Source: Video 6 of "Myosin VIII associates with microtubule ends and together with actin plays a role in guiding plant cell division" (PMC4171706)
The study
The authors use genetics and live imaging, mainly in the moss Physcomitrella patens and also in tobacco BY-2 cells, to ask whether class VIII myosins (actin-based motor proteins) and actin have a part in plant cell division. Moss protonemata are branched filaments of cells that divide without a preprophase band.

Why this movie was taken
It follows one protonemal apical cell, a type that divides more often than branching cells, to compare the myosin with microtubules over time. The line lacks all five native myosin VIII genes and expresses Myo8A fused to three GFPs, plus mCherry-tubulin, which labels microtubules. No drug is mentioned. Top panel: Myo8A-GFP in grey; middle: mCherry-tubulin in grey; bottom: merge, Myo8A-GFP green and tubulin red. Large globular structures in the GFP channel are autofluorescent chloroplasts, not myosin. Scanning confocal, a single focal plane every minute; the printed clock runs from 0 to 15 min. Scale bar 5 µm.

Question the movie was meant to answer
Where is Myo8A-GFP in a dividing apical cell, how does its distribution compare with that of the microtubules, and does either change over time?

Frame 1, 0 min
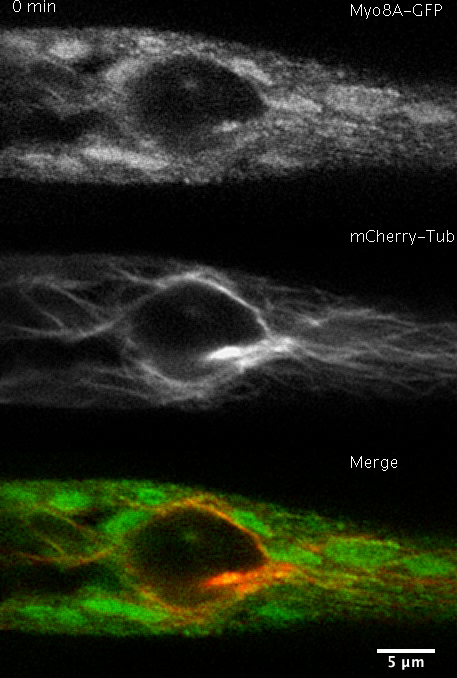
A moss protonemal apical cell grows at its tip and divides repeatedly, each time building a new cross-wall behind that tip. In land-plant cells, microtubules form the spindle and then the phragmoplast, an array that directs vesicles into a cell plate growing outward to the parental wall. Without a preprophase band, these cells must guide that plate some other way. The experiment asks whether an actin motor could take part, by following where Myo8A, here the only myosin VIII present, sits relative to microtubules.

The cell is still before nuclear envelope breakdown, probably in prophase: the nucleus excludes both tubulin and most Myo8A-GFP, and its faint inner spot is probably the nucleolus. Microtubules wrap the nucleus and stream into the cytoplasm on both sides. They are densest on one flank, where a thick bundle presses against or indents the nucleus and joins the array running toward the narrowing, probably tipward, end. Such perinuclear gathering would supply microtubules for a spindle, though none has formed yet.

Myo8A is mostly diffuse and finely speckled in the cytoplasm, among autofluorescent chloroplasts, with no evident cortical band marking a division site. A small Myo8A-channel streak coincides with the brightest tubulin, suggesting early association, although channel bleed-through could contribute.

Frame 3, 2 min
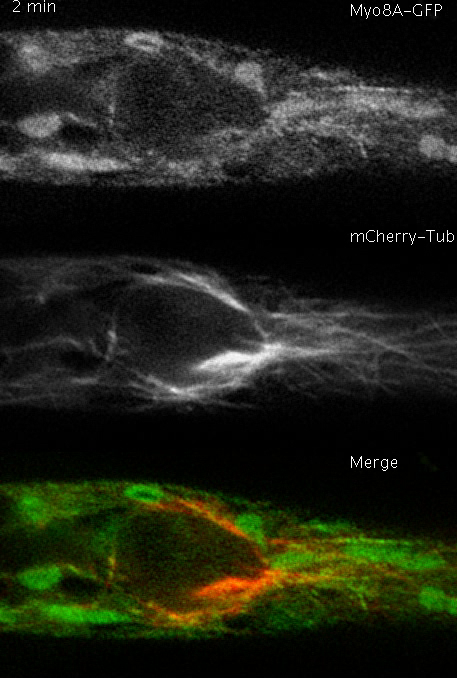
The nuclear envelope has probably become permeable, moving the cell from prophase into prometaphase. Between 1 and 2 min the faint nucleolar spot disappears and diffuse Myo8A and tubulin begin to fill the formerly dark nucleus, each rising there by well over half, as expected when the barrier fails and soluble proteins enter. Chloroplasts stay outside, so the nuclear territory remains distinct.

Microtubules are meanwhile reorganising into what is probably an early spindle. They thin out in the basal cytoplasm, while the tipward bundles thicken and converge on a point at the nucleus's tapered end; the wedge on one flank now reaches farther into the nuclear region. This tip-side bias suggests that one pole is organising ahead of the other.

Some Myo8A now lies in filamentous streaks tipward of the nucleus and on a short microtubule segment at its basal edge. Along the brightest tubulin wedge Myo8A persists as a narrow streak, still centred on the bundle but no stronger than at 0 min although the wedge has grown. Myo8A therefore does not simply scale with tubulin, which suggests selective association. No spindle-wide Myo8A enrichment or cortical band is evident.

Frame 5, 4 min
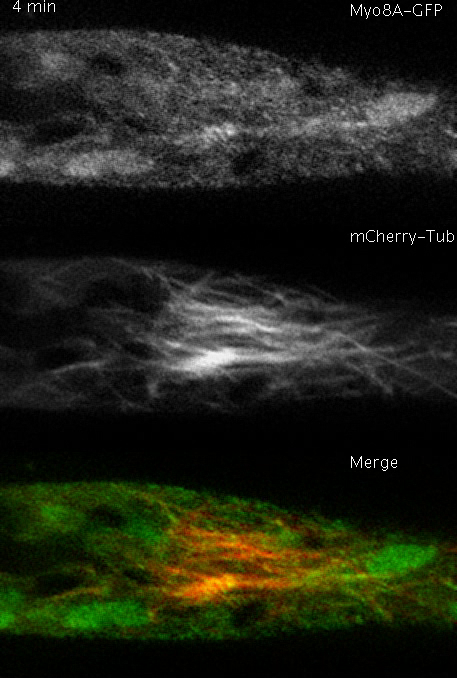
The microtubules have moved into the former nuclear territory and are assembling a spindle, so the cell is now well into prometaphase. At 3 min bundles already cross a shrinking dark region. By 4 min that region is gone, replaced by bundles roughly parallel to the cell's long axis, among diffuse Myo8A. Loss of the nuclear envelope probably lets microtubules reach the chromosomes, which are unlabelled here, and new nucleation and bundling add to the array. Its ends are still loose and frayed, and the tight tipward convergence seen through 3 min has spread out, so the earlier idea of a leading pole is weaker. A small focal shift could exaggerate the change.

Myo8A builds up on the brightest bundle, with a streak continuing tipward. The narrow streak present at 2 min brightens by about a third at 3 min and by about half at 4 min, while diffuse Myo8A nearby changes little. This looks like recruitment; bleed-through is less likely but hard to exclude from this bundle alone, because its tubulin is close to saturating the display. Whether Myo8A binds microtubules directly or through actin among them is unresolved. Myo8A remains patchy across the spindle, with no evident cortical band.

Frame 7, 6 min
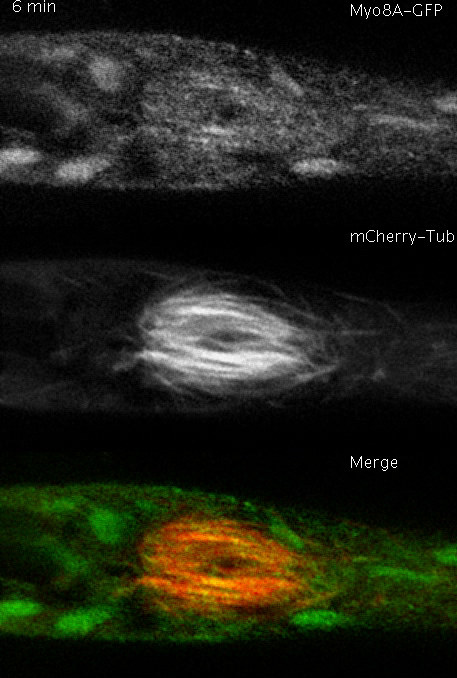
The cell has compacted its loose prometaphase array into a bipolar, barrel-shaped spindle aligned with the filament axis. At 5 min the bundles are already denser but their ends still splay; by 6 min they bow around the centre and draw in at both ends, with a blunter basal side and a more tapered tipward side. Cytoplasmic microtubules fade over the same two minutes, leaving a few stray ones, so tubulin is probably being redistributed by depolymerisation outside and nucleation, bundling and motor-driven focusing within.

A small central gap, low in both tubulin and Myo8A, is probably occupied by unlabelled chromosomes. It shows no clear plate across the spindle, so metaphase alignment cannot be confirmed.

Myo8A now forms a faint, speckled haze over the spindle, with short streaks on some bundles, brightest near mid-spindle. Equally bright tubulin elsewhere carries less, supporting selective association. A tipward streak with little matching tubulin could be Myo8A on actin or a chloroplast edge. No cortical band is evident.

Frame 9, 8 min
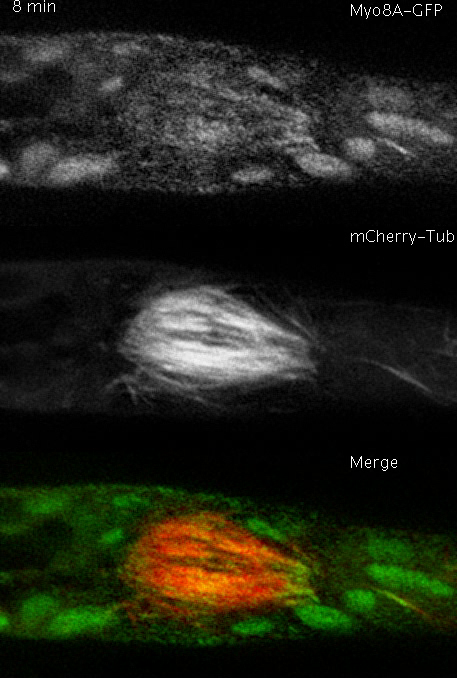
The cell is focusing the tipward pole of its spindle, and Myo8A is collecting there. By 7 min the tipward bundles converge on a narrow apex with finer microtubules fanning from it. By 8 min the spindle is a dense teardrop, still broad at its basal end, so the two poles are unequally focused. Minus-end clustering by motors and crosslinkers probably draws the apex together, as in other acentrosomal spindles. The central gap narrows to thin slits as bundles fill in, but no chromosome plate or anaphase separation is evident.

Myo8A forms streaks along the tipward bundles at 7 min, then short, bright strands at that pole at 8 min, where tubulin is weaker than mid-spindle. This favours enrichment near microtubule ends over uniform binding or bleed-through. A diffuse mid-spindle patch remains. Tipward in the cytoplasm, Myo8A also lines part of an isolated microtubule bundle. The unmatched streak at 6 min was probably a chloroplast edge, since a chloroplast then appears there.

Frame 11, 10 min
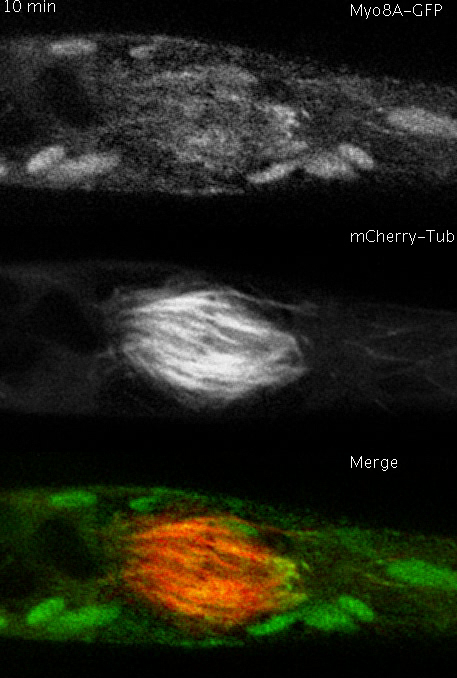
The cell is holding its spindle bipolar while reshaping it, and Myo8A remains concentrated at the tipward pole. The teardrop seen at 8 min does not last: by 10 min the spindle is a little shorter and wider, its bundles bow outward, and the tipward end is blunter. Continuing microtubule turnover and shifting sliding and pole-focusing forces probably reshape it, though a tilt through the focal plane could contribute. The central slits no longer form one obvious gap, and neither a chromosome plate nor anaphase separation can be identified.

Myo8A lies along splayed bundle ends at 9 min, then gathers into a compact, irregular cluster at 10 min, where tubulin is weak. Its persistence there suggests retention near microtubule ends, perhaps with actin or other pole-associated material. The basal pole shows no matching cluster, while the mid-spindle haze remains.

Myo8A also decorates a microtubule bundle beside the tipward shoulder at 9 min, but far less at 10 min, suggesting transient association. No cortical band is evident.

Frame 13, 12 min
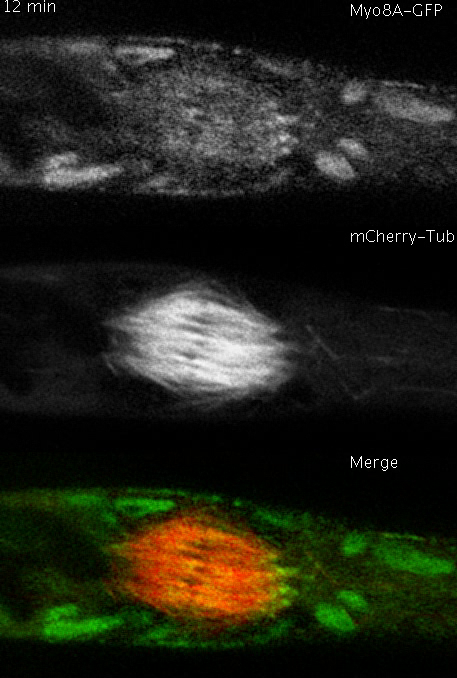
The cell has probably brought its spindle close to metaphase, with Myo8A still held at the tipward pole. From 10 to 12 min the bowed bundles straighten into a dense, nearly parallel array, and short tubulin-poor slits line up across mid-spindle. Unlabelled chromosomes gathering at the equator, under balanced pulling by kinetochore fibres, could produce this, but the slits alone do not prove alignment. No central gap or half-spindle separation marks anaphase.

At 11 min Myo8A forms streaks at the tipward pole and on a thin microtubule segment projecting beyond it. By 12 min that projection is gone, and Myo8A sits as a row of short foci capping several bundle ends. The pole is therefore a stable site whose detailed pattern changes each minute, consistent with Myo8A following microtubule ends as they turn over.

At 11 min Myo8A also lines thin microtubules that splay from the basal pole, about as strongly as those at the tipward end. Basal microtubules can therefore carry Myo8A; what the basal pole lacks is a cap of foci over its bundle ends.

Cortical Myo8A specks are scattered along the flanks, not gathered into a clear division-site band.

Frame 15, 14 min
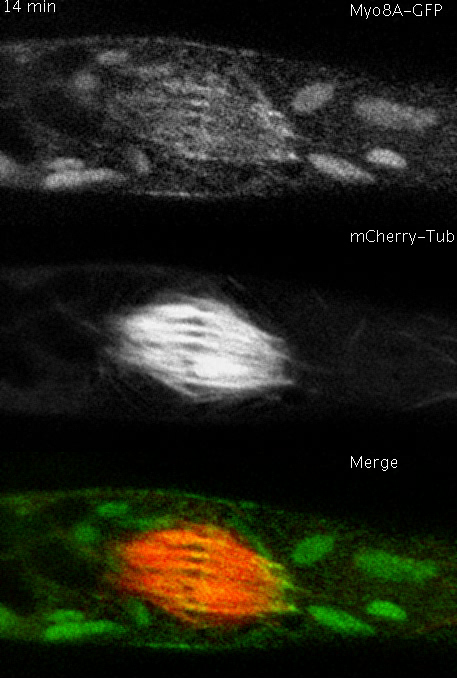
The cell is now probably at metaphase, and Myo8A occupies two places in the spindle: the tipward pole and, more distinctly than before, the equator. By 14 min the tubulin-poor slits stack more clearly across mid-spindle, as expected if unlabelled chromosomes have aligned between microtubule bundles. The half-spindles have not separated, so anaphase is not yet visible.

At 13 min Myo8A forms a crescent capping the tipward bundle ends, with one bright spot beyond them near a faint projecting microtubule. By 14 min that spot is gone and the cap has become a slanted row of foci following the pole's new oblique edge. Myo8A thus continues to track the bundle ends as the pole is reshaped.

At 14 min short Myo8A streaks also lie on bundles between the equatorial slits. The brightest tubulin nearby has less, which argues against bleed-through, although exclusion from chromosomes could sharpen the pattern. Thin cortical Myo8A lines flank the spindle, but do not clearly mark a division site.

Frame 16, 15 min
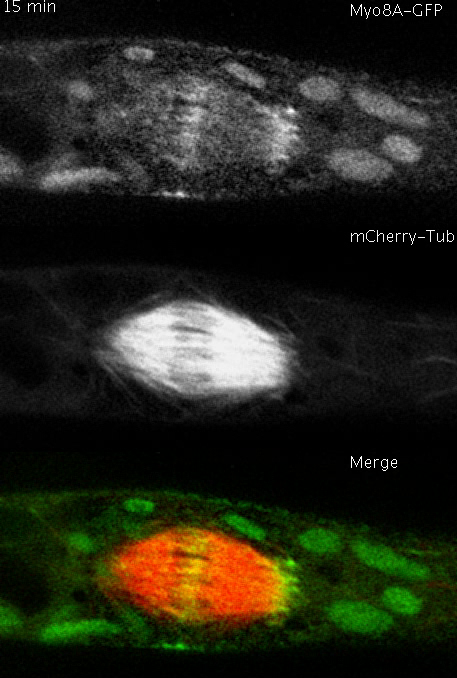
The cell ends the movie in probable metaphase, with Myo8A now forming a nearly continuous band across the spindle equator. Over this minute the separate streaks of 14 min join into that band, broken mainly by the tubulin-poor slits where chromosomes probably lie. Tubulin there is dimmer than in the half-spindles, so bleed-through cannot explain it. Myo8A is probably binding microtubules that overlap or end at the equator, where the phragmoplast would later form. Actin seems less likely to hold it: in a latrunculin-treated apical cell from the same study, a similar mid-spindle band is present.

The spindle bundles become denser and the slits partly fill, but the half-spindles have not separated. At the tipward pole, the slanted row of Myo8A foci broadens into a cap of short projections over the bundle ends; the basal pole has only faint haze.

On one flank, the faint cortical Myo8A line present at 14 min concentrates into a short, bright patch, more than twice as bright as the cortex beside it and roughly in line with the equatorial band. This is the best hint yet of a division-site mark, but the opposite cortex shows no equal patch in this plane. Phragmoplast guidance remains untested here, because the movie stops before cytokinesis.

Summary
A moss apical cell turned its perinuclear microtubules into a bipolar spindle, and Myo8A moved from mostly cytoplasmic to distinct spindle sites. At 0 min microtubules wrapped an intact nucleus that excluded tubulin and most Myo8A. The nuclear envelope probably failed at 1–2 min. By 4 min bundles filled the former nuclear territory, and a Myo8A streak on the brightest one, faintly present from the start, had strengthened. As cytoplasmic microtubules faded, the bundles compacted into a barrel about 15 µm long by 6 min and a teardrop by 8 min, then straightened by 12 min. Pole-focusing motors, turnover and kinetochore attachments probably drove this, though none was labelled. Tubulin-poor slits lined up across mid-spindle at 12–15 min, suggesting aligned chromosomes and metaphase. Myo8A gathered at the tipward pole from 7–8 min, capping bundle ends whose pattern changed each minute. A weak, diffuse mid-spindle excess from about 8 min sharpened into equatorial streaks at 14 min and a nearly continuous band by 15 min. Anaphase, phragmoplast and cell plate were not recorded.

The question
The movie answers clearly that Myo8A associates with the mitotic spindle and that both distributions change, but only partly where it acts in division. Myo8A begins mostly diffuse while microtubules surround the nucleus (0 min), strengthens on a subset of bundles (4 min), then concentrates at tipward bundle ends (8, 12 and 15 min) and the equator (14–15 min). It never simply copies tubulin: the densest half-spindle regions carry less Myo8A than the equator or tipward pole. A cortical patch near the equatorial plane at 15 min hints at a division-site mark, but appears on one flank only. This movie does not test actin dependence or phragmoplast guidance, and shows one cell in one plane. In a latrunculin-treated cell from the same study (Video 8), the mid-spindle band is still present, so it probably does not need intact actin.

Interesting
1. Myo8A caps the tipward pole, but the basal pole has only faint haze, although thin basal microtubules can carry Myo8A (11 min). The poles may differ in composition. Confidence is moderate: a tilted spindle could hide a basal cap here, but a z-projected apical cell (Video 7) also has Myo8A foci at its more tapered pole only. The latrunculin-treated cell shows no distinct cap, but chloroplasts crowd its poles. Counting caps in many cells with and without latrunculin would show whether actin places them.

2. The equatorial band and one-sided cortical patch are roughly in line at 15 min. Myo8A may link the future division plane to the cortex before a phragmoplast exists. Confidence is good for the band, low to moderate for the link. In Video 7, bright cortical foci flank the mid-spindle band on both sides before the band narrows sharply, so the missing second patch here may lie out of plane. Three-dimensional imaging through cytokinesis could show whether the patch predicts where the plate attaches.

3. A dense microtubule wedge indents one flank of the nucleus at 0 min, before the envelope fails, and a bright bundle persists nearby at 4 min. It could be a local nucleation site that seeds the spindle. In moss protonemata, perinuclear microtubules are denser on the apical side and their formation depends on γ-tubulin but not augmin (PMC5371999), which fits. Confidence is moderate for the tip-side bias, low for the seeding role. Imaging γ-tubulin and EB1 would show whether microtubules originate in the wedge.

